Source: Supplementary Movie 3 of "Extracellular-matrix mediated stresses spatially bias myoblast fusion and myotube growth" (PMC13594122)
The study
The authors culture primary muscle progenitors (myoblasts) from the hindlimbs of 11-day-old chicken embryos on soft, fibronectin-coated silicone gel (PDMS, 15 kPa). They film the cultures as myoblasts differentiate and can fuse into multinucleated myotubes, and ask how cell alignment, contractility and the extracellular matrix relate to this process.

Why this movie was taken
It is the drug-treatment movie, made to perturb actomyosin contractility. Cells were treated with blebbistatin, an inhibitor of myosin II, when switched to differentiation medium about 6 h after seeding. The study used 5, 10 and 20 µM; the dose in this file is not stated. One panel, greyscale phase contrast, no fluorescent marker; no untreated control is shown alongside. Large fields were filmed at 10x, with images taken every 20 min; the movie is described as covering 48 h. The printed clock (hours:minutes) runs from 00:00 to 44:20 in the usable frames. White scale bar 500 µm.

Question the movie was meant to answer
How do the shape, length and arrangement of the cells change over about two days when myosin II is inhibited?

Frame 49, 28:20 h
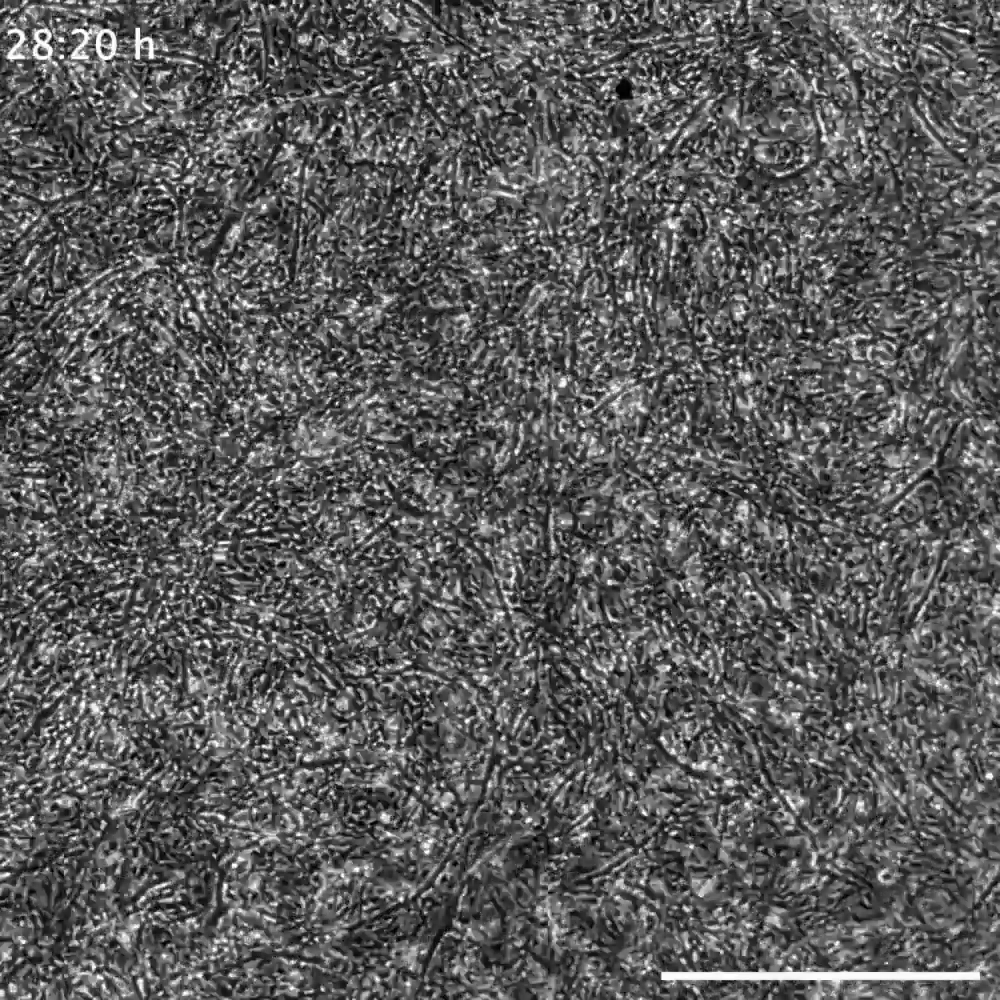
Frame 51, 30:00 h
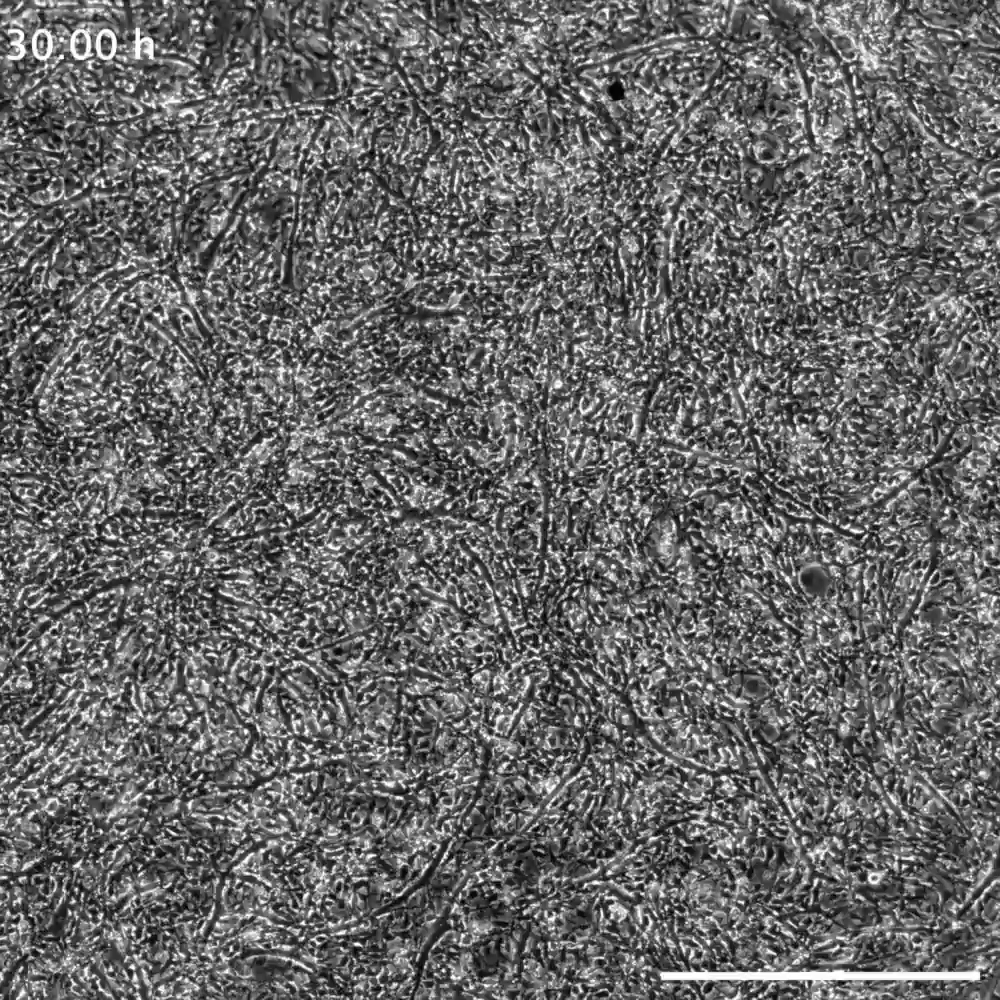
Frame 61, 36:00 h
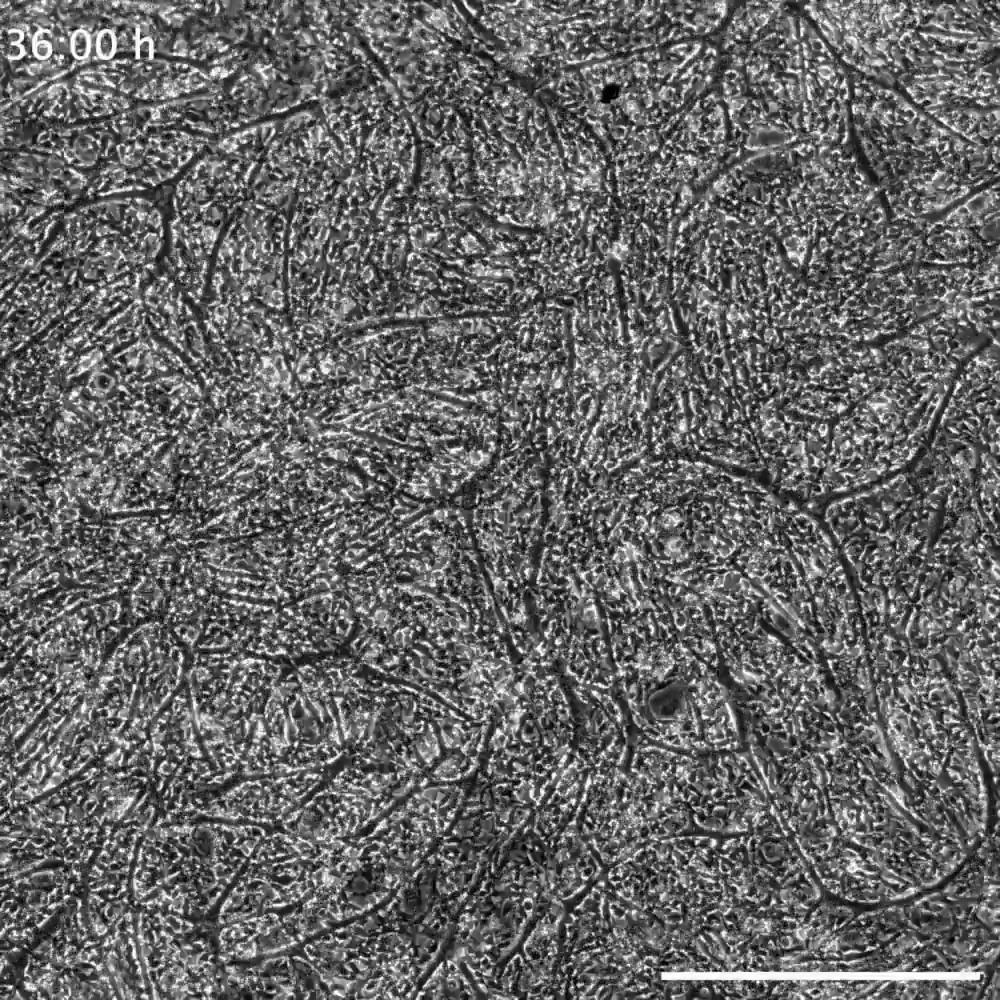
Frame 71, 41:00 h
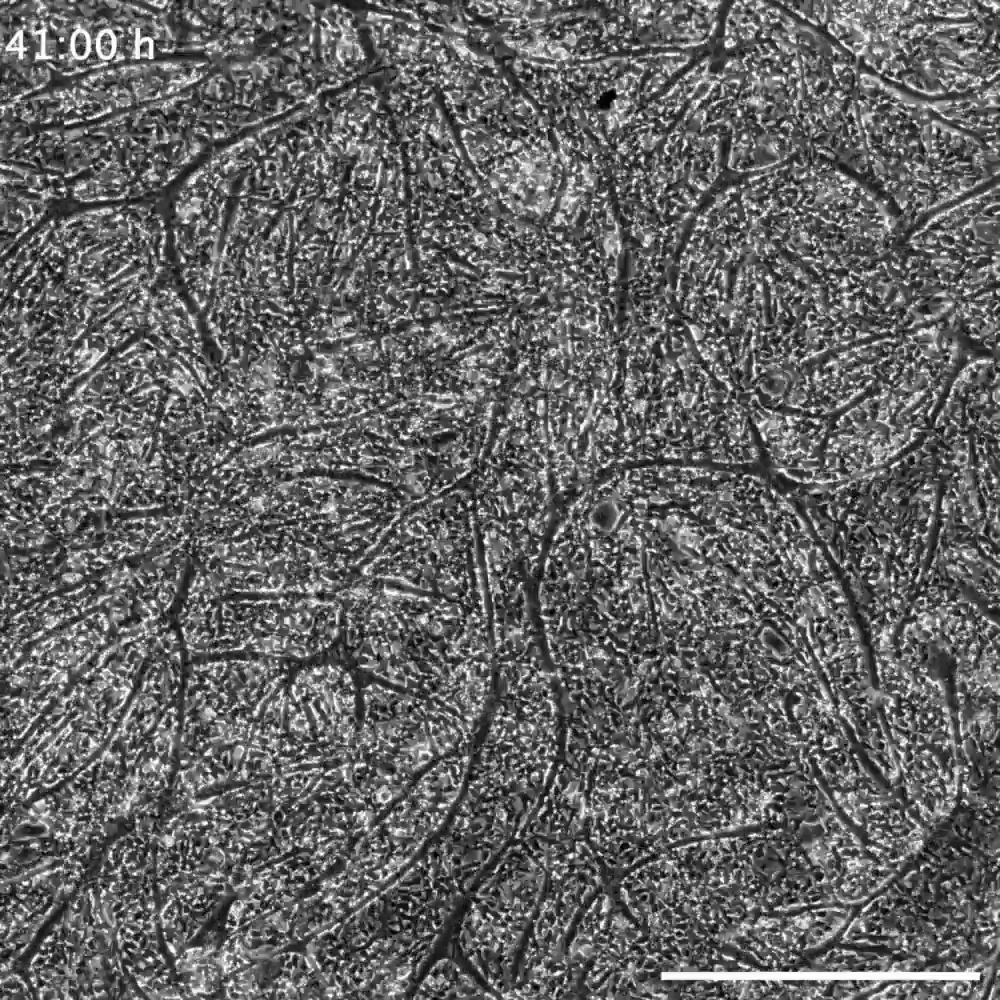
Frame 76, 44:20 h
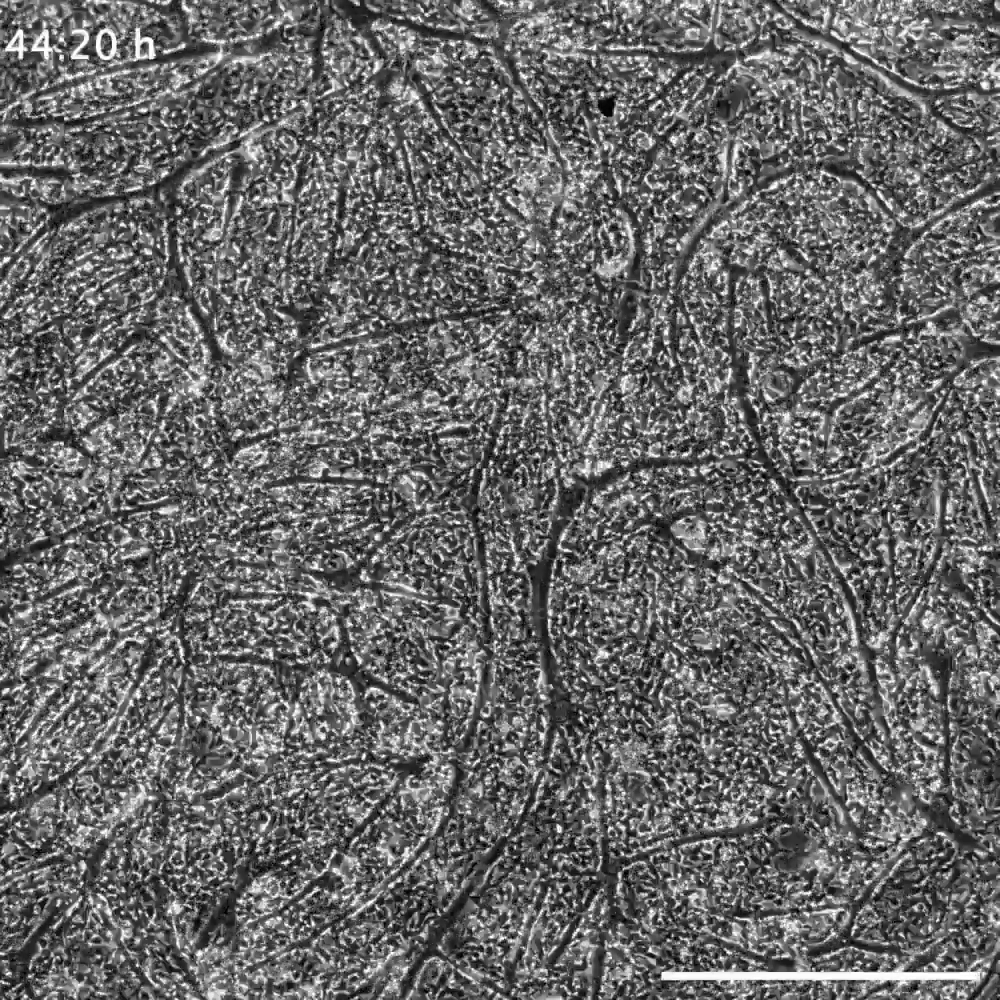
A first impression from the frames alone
Linked early myotubes turn phase-bright in sequence and vanish, while adjoining strands survive. Frames: the H is dark and intact at 36:00. The cross-link and right limb are bright by 37:00, and at 38:00 only the left limb is a long bright streak, after which the set is gone. By the earlier notes, brightness covers about 500 µm of strand in about 80 min, roughly 6 µm/min on average. The dark cross-link was already present by about 33:40, so collapse follows linking by about 3 h. Established knowledge: calcium waves in muscle are far faster than this, so a calcium wave alone does not set the pace. Inference: a slow death front through shared cytoplasm, mechanical unzipping of adhesions, or one retracting strand dragging the next loose. The sharp limit at the neighbouring curved strand could mark the edge of a syncytium.

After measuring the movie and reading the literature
Linked muscle strands brighten in sequence and vanish
In one event in one chick muscle culture treated with a myosin blocker, an H-shaped set of seemingly joined young muscle strands turned bright, first in the middle and right side and then up the left side, and was gone within about three hours, while three neighbouring strands did not brighten.

When young muscle cells fuse they make long tubes with shared cytoplasm. If one part of such a tube fails, does the failure stay local or travel through everything it has fused with? This movie of chick myoblasts in blebbistatin holds one event (1 in 1 movie) that raises the question but cannot answer it: there is no death dye, cytoplasmic label or matched control.

The event is real. At 36:00 an H of two dark limbs and a cross-link lies right of centre. At 36:40 the cross-link and adjoining right limb are broad, bright and granular, while the left limb is still dark by eye. The left limb then lights upward from the junction at 37:00, 37:20 and 38:00, by which time the cross-link and most of the right limb are gone. By 39:00 the left limb has no bright part. Its leading edge stood still between 36:40 and 37:00, then moved at 4.3 and 4.4 µm/min, so the advance may be stepwise. The dark trace of the lower left limb did not return by 44:20, and 0 of 3 neighbours lit up, although one of them faded later. Loss of the thinner parts rests on sight. Drift, exposure and repeated frames do not explain it. No other patch in frames 48-76 is as large, and other strands I suspected of collapsing persist.

I favour spreading death of a branched tube. The strand brightens where it lay, shows no obvious shortening, then disappears. Peeling of linked strands is a serious rival: gaps of 20-40 min could hide recoil. Also against me, the upper left limb was briefly bright about three hours earlier without being lost. Fusion is inferred from appearance, so the limit at neighbouring strands cannot be called the edge of a syncytium.

The paper uses the treatment to study order and myotube length. It does not mention strand loss in what I read, and Supplementary Fig. 2, cited with this movie, shows fixed cells only. Blebbistatin is known to be cytotoxic over long times and phototoxic. The other movies cannot serve as controls.

Slow death waves are known: ferroptosis crosses human cell sheets at 5.5 µm/min and accompanies muscle remodelling in the avian limb. Early myotubes of Rb-deficient mice degenerate. What I did not find in print is loss confined to one branched myotube. Similar speed is a lead, not evidence of ferroptosis. With one event in a drug-treated culture, interest is moderate.

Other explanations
1. Mechanical unzipping or peeling from the layer, strand after strand; about 28%. For: lifted cells turn phase-bright and can float off; linked strands could drag each other loose; stepwise advance fits. Against: little sideways shift or recoil by eye, left limb keeps its course while bright, but 20-40 min gaps could hide a recoil.
2. Retraction from an end; about 4%. Against: starts near the middle, no shortening seen.
3. Focus change or strands covered by other cells; about 7%. For: layered culture, earlier transient brightness of the upper left limb. Against: local, ordered, lower left limb not back by 44:20.
4. Stitching, compression or clock artefact; about 2%. Against: five clock-stamped frames, no repeats, follows curved strands.
5. Separate cells dying or detaching by chance in the same hours; about 4%. Against: adjoining, ordered, by far the largest such patch.

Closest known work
Nearest, opened at passages: PMC11639682: ferroptosis spreads cell to cell as a ROS wave at 5.52 +/- 0.09 µm/min in human RPE cells, and accompanies muscle remodelling in the avian limb. Same: slow spreading loss, avian muscle, similar order of speed. Differs: cell populations, with dyes and inhibitors. Left as new: loss that follows one branched strand set and was not seen in its neighbours, without evidence of mechanism.
PMC3053373 (opened at passages): Rb-deficient mouse myotubes form, then degenerate, rescued by autophagy inhibitors. Same: early myotubes lost after fusion. Differs: over days, no front along a tube in the passages read.
PMC4886532 (opened at passages): blebbistatin is cytotoxic in long experiments and phototoxic below 500 nm through ROS. A possible cause, not the pattern.
Abstract only: PMC11237086, apoptotic trigger waves in Xenopus extract; PMC3720247 and PMC5863043, death waves in C. elegans.

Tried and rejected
A first kymograph misplaced the upper left limb and missed its brightness; repeated with a refitted path and lateral search. Generic bright-patch detection was swamped by background and replaced by the dark-then-bright detector. Candidate second events (right arch, branched left strand, two flagged patches) were viewed: the strands persist, so no second collapse. Movie 4 disappearance search returned no output and is not counted as a negative. Dark round bodies near the H also occur elsewhere, so they are not used as the trigger. A constant-speed front is dropped: the edge did not advance from 36:40 to 37:00. Literature searches found no report of this in myotube cultures.

